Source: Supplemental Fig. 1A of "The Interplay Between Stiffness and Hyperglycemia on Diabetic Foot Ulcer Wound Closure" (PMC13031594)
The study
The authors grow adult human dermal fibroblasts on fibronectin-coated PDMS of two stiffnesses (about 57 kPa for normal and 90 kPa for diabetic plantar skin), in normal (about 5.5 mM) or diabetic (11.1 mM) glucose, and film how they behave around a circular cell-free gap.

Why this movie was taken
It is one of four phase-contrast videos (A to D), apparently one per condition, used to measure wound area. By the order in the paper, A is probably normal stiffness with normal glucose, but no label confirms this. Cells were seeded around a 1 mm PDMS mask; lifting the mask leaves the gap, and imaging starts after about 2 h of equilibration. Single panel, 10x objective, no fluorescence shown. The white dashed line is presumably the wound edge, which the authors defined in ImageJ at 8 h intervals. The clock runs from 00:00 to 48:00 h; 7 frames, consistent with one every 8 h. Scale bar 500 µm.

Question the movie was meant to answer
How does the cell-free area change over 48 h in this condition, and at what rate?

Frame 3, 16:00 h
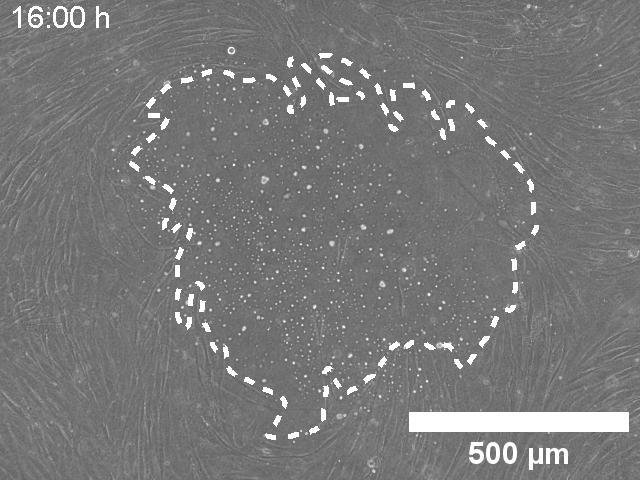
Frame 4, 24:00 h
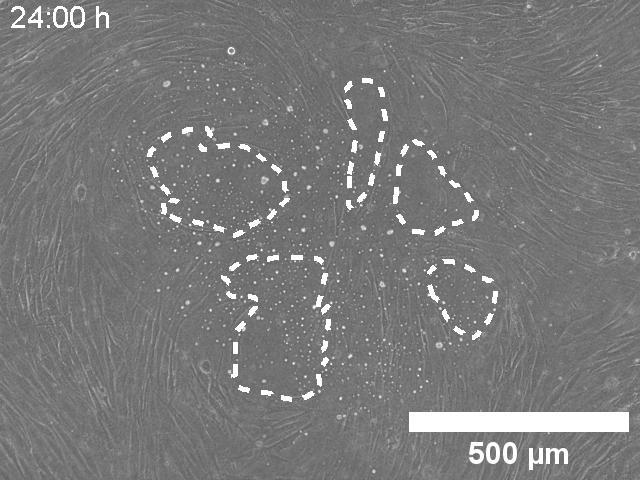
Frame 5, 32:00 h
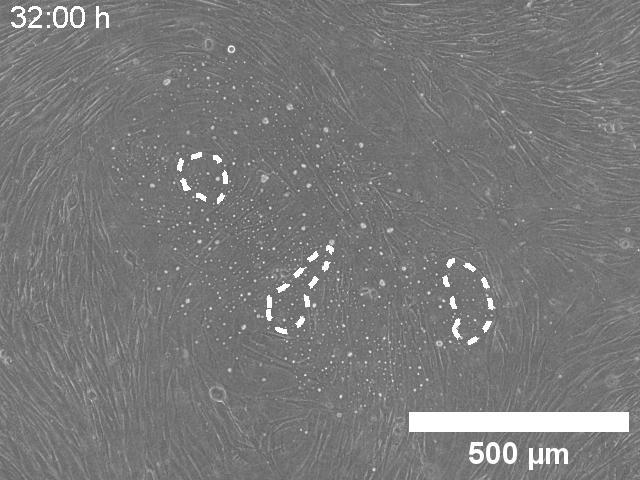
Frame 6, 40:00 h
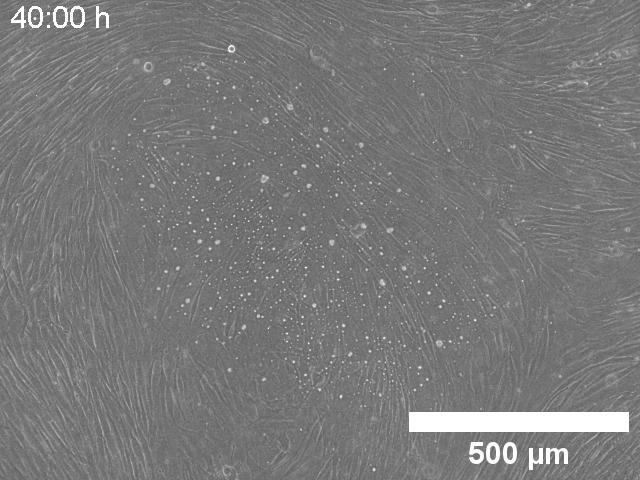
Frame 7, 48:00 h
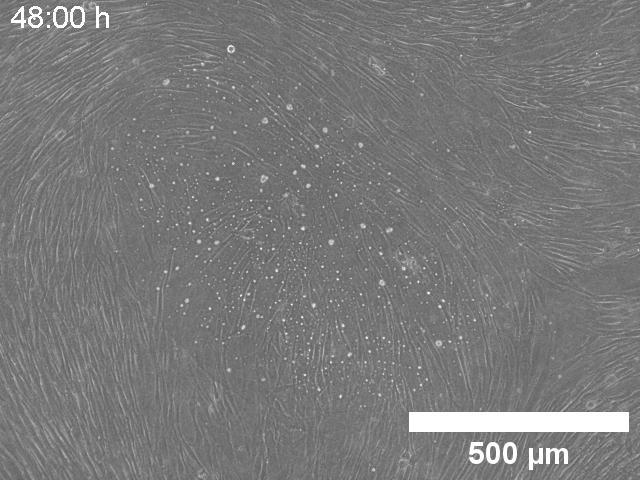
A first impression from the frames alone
The last uncertain bare spot sits at the core of a swirl in cell orientation. Seen: at 24 and 32 h this island is among the last to close. At 40 and 48 h cells arch over its top, run steeply down its left side and run obliquely on its right, but no cell is clearly resolved inside. Known: confluent spindle-shaped fibroblasts order like a nematic, and orientation must fail at a defect core. Inference: closure may stall where arriving cells meet with incompatible orientations, because elongated cells would have to bend sharply to fill the core. Alternatively, the hole persisted for another reason and guided the cells round it. If defect cores are the last places to fill, alignment in the sheet could help predict where a wound stays open.

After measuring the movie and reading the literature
A late gap closed beside misaligned cells
Around one of three late-closing spots in a fibroblast gap the cells really do curve and fail to line up, but the spot is not a simple swirl centre, whether it stayed bare cannot be told, and late-closing spots in four gaps were not clearly closer to such misalignments than chance.

When fibroblasts close a round gap, do the last holes sit where cells cannot agree on a direction? The test that matters first: across ten late islands in four wells, the mean distance to the nearest 48 h alignment defect was 178-208 um, against 220-243 um for random points (p=0.10-0.17). That leans towards the idea but does not establish it. Staining the site and timing the defect against the narrowing cannot be done with these 8 h frames.

What is seen is real but different from the first description. The left island is one of three still outlined at 32 h; none is outlined at 40 h, so 'last' cannot be ranked. Cells do arch over it, descend on the left and slant on the right. A method that recovered planted defects gives +1/2 on circles of 250-295 um in 9 of 9 settings at 48 h, but -1/2 at 70-125 um in 9 of 9. It is a three-armed junction about 60 um away, with +1/2 defects either side, not a swirl core.

Whether the spot is bare is undecided. Its change from the 0 h image (1.95-1.98) exceeds the largest early bare-to-bare change at 85 points (1.68), suggesting cover. Yet it is almost the least-changed ground in the gap (rank 0.01), and no bare reference exists at 40-48 h. The authors draw no outline there at 48 h.

The other two islands in this well were roughly 190-240 um from a defect, no nearer than typical random points, and lasted to the same frame. The right-hand one healed into ordered cells. So a defect is not needed for lateness here.

One contributor is visible earlier. At 8-16 h the cells round this gap wind by +1 on 10 of 10 contours; drawn lines alone on noise gave 21 of 120. The other wells gave 4, 6 and 9 of 10 (1B, 1C, 1D), so the pattern is not general, and in this well it falls to 1 of 15 by 32-48 h. That the edge causes the later defects is untested.

The source paper measures area, tracks and single-cell actin, not sheet alignment. The nearest work I opened ties fibroblast density to imposed defects, lower at negative ones; others describe half-integer defects in myoblast sheets and modelled holes. What is left as new is one junction beside one late patch. I commit to ordinary closure with neighbouring misalignment, about 60%. Deciding data would be the original 10-min phase and nuclear series, scored blind over many wells.

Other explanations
1) A defect stalls closure (first reader): about 15%. For: low coherence; +1/2 on large circles; -1/2 about 60 um away; 2 of 10 late islands lie within about 60 um of a defect; pooled trend. Against: p=0.10-0.17; the other two islands of the same well are 229-238 and 192-227 um from a defect, no nearer than typical random points (ranks 0.43-0.47 and 0.36-0.43), yet lasted to the same frame. Cause untested.
2) The hole persists and cells wrap round it, so the disorder is its scar: about 30%, overlapping with the best explanation. For: winding round the whole gap at 8-16 h in this well (10 of 10) precedes the split. Against: the right island healed into ordered cells (coherence rank 0.77); 1B lacks the edge pattern.
3) Poor visibility explains 'no cell clearly resolved inside': about 60%. For: only 53-57% of pixels near the site are bead-free; the centre, outlined as closed from 24 h, looks equally empty; residual exceeds early bare change. Against: the site has nearly the lowest residual in the gap (rank 0.01), so thin cover or a small bare patch remains possible; focus or interpolation may have raised the late floor.
4) Beads or altered substrate delay entry: about 10%. Beads are fixed from 0 h, but also dense at the centre, which closed by 24 h.

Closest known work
Nearest, opened: PMC10372565. NIH 3T6 fibroblasts on ridges imposing +1 and -1 defects; density higher at +1 and lower at -1. Same: fibroblast misalignment linked to local density, low at negative defects. Differs: imposed integer defects, no wound. Left as new: a spontaneous -1/2 beside one late-closing patch of a fibroblast gap, one site only.
PMC10019763 (opened): C2C12 myoblast sheets have +1/2 and -1/2 defects; stationary +1/2 defects gather cells and start bilayers. Same: half-integer defects in spindle sheets. Differs: no gap; accumulation rather than a bare core.
PMC13469578 (opened): model in which +1/2 pairs open holes in epithelial layers, and flows then align cells along the border. Same: holes and defects, with the hole aligning neighbours. Differs: opening rather than closing, epithelium, simulation.
PMC8767198 (abstract only): boundary geometry induces and predicts defects in spindle-cell alignment; no closing gap mentioned.
PMC13404738 (abstract only): millimetre circular gap closure in epicardial monolayers; no defects mentioned in the abstract.

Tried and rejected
Still-image texture as a test for bare ground: covered areas among the beads score the same. Winding at the site inside dashed outlines or on bare ground: scatters from -1 to +1. Island extraction failed at a high threshold, repeated lower; some 1B and 1D centres were set from those outputs plus the visible outlines. My first distance test (p=0.27-0.41) wrongly dropped defects outside the gap, including one at about (566,322), and put the right island about 500 um from any defect; with all defects kept it is 229-238 um and p=0.10-0.17, which moves towards the first reader's idea. Testing only +1/2 or only -1/2 (same filter) gave p=0.27-0.47. My first claim that the site was probably covered rested on a few points; over 85 points the site has nearly the lowest residual, so that claim is withdrawn. Ring contours cross the scale bar and labels, so a visible-arc version and an overlay-only control were run. Matching 2A to this well failed.

